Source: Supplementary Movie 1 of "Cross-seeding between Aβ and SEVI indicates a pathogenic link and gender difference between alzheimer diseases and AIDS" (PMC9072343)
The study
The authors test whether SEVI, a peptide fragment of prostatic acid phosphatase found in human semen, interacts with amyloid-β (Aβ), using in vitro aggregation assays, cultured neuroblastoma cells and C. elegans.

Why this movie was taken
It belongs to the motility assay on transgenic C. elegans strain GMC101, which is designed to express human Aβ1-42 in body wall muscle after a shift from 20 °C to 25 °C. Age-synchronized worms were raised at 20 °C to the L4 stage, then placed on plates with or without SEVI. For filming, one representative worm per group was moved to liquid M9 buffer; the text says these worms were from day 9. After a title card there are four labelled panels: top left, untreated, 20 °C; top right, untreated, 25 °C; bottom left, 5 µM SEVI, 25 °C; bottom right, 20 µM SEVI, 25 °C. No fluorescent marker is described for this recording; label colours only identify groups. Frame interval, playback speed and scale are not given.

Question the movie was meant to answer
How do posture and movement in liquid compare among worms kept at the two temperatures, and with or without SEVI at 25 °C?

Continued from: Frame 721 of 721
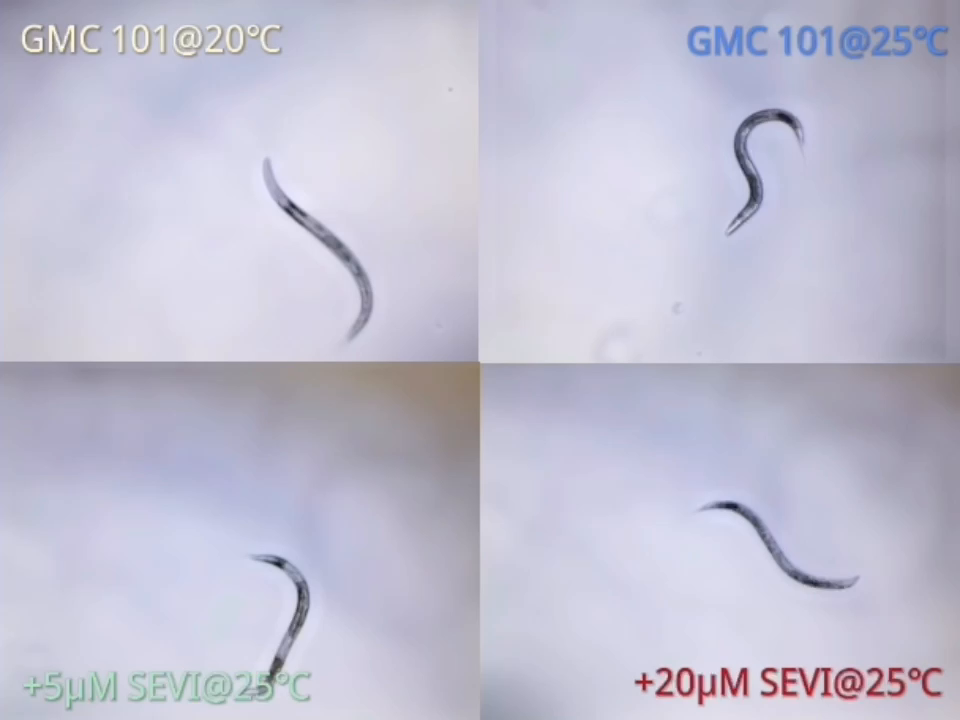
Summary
C. elegans swims when motor neurons contract body wall muscle on one side while the other relaxes, and each bend travels along the body. GMC101 is designed to make Aβ1-42 in that muscle, so failing bends could reflect Aβ damage, though warmth and ageing also slow worms. All four worms fade into view together from about frame 123.

From then to frame 721, the 20 °C worm repeats full head-first strokes, one cycle about every 34 frames (28–42), turns through more than a full circle and shows no visible fatigue. The untreated 25 °C worm keeps one hooked S; no part of it moves by more than about 2.5% of body length. The 20 µM SEVI worm swings steadily, one cycle about every 82 frames (76–92), with its blunter end leading and much deeper bends on one side. The 5 µM worm also bends deeply both ways, but unevenly: its hooks near frames 175, 359, 451 and 611 are 92 to 184 frames apart. It almost stops around frames 219–290, with shorter pauses later.

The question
The movie answers partly. It clearly shows how these four individuals differ: the 20 °C worm swims fully, the untreated 25 °C worm is immobile, the 5 µM SEVI worm swings deeply but irregularly, and the 20 µM worm swings regularly but slowly. Frames 141, 371 and 721 show the contrast best, because the untreated 25 °C posture is unchanged while all three other worms take new shapes.

The pattern fits SEVI partly preserving movement at 25 °C. In the original description of GMC101, adults stayed mobile at 20 °C over four days but were paralysed within 48 h of a shift to 25 °C (PMC3519830), so the two untreated worms behave as that work would predict. The movie cannot establish group averages or dose dependence from one selected worm each, and rates compare across panels only if playback speeds match. It shows no Aβ, and without an Aβ-free strain cannot assign the difference to Aβ toxicity.

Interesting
1. The 5 µM worm moves in bouts. Its bends are deep on both sides, so its muscle probably works while motor drive is unreliable. I am fairly sure of the long hold and the uneven timing, but not their cause. Longer recordings with muscle and motor neuron calcium imaging would separate muscle from nerve failure.

2. The untreated 25 °C worm's head stays as fixed as its body. This could be death or unusually complete paralysis. Immobility is certain; its cause is not. Touch response, pharyngeal pumping and optogenetic muscle stimulation would test it.

3. The large bends of both SEVI worms run from the blunter end, probably the head, toward the tail, so head-to-tail coupling is not lost at either dose. In the 5 µM worm, however, weaker bends near frames 501 and 667 arise in the midbody while the head stays turned the other way. Coupling may therefore slip at times, or the midbody may be able to start bends itself. I am moderately sure of the contrast in these two worms. Curvature maps from many blinded worms, with Aβ-free controls, would show whether it is consistent and Aβ-dependent.

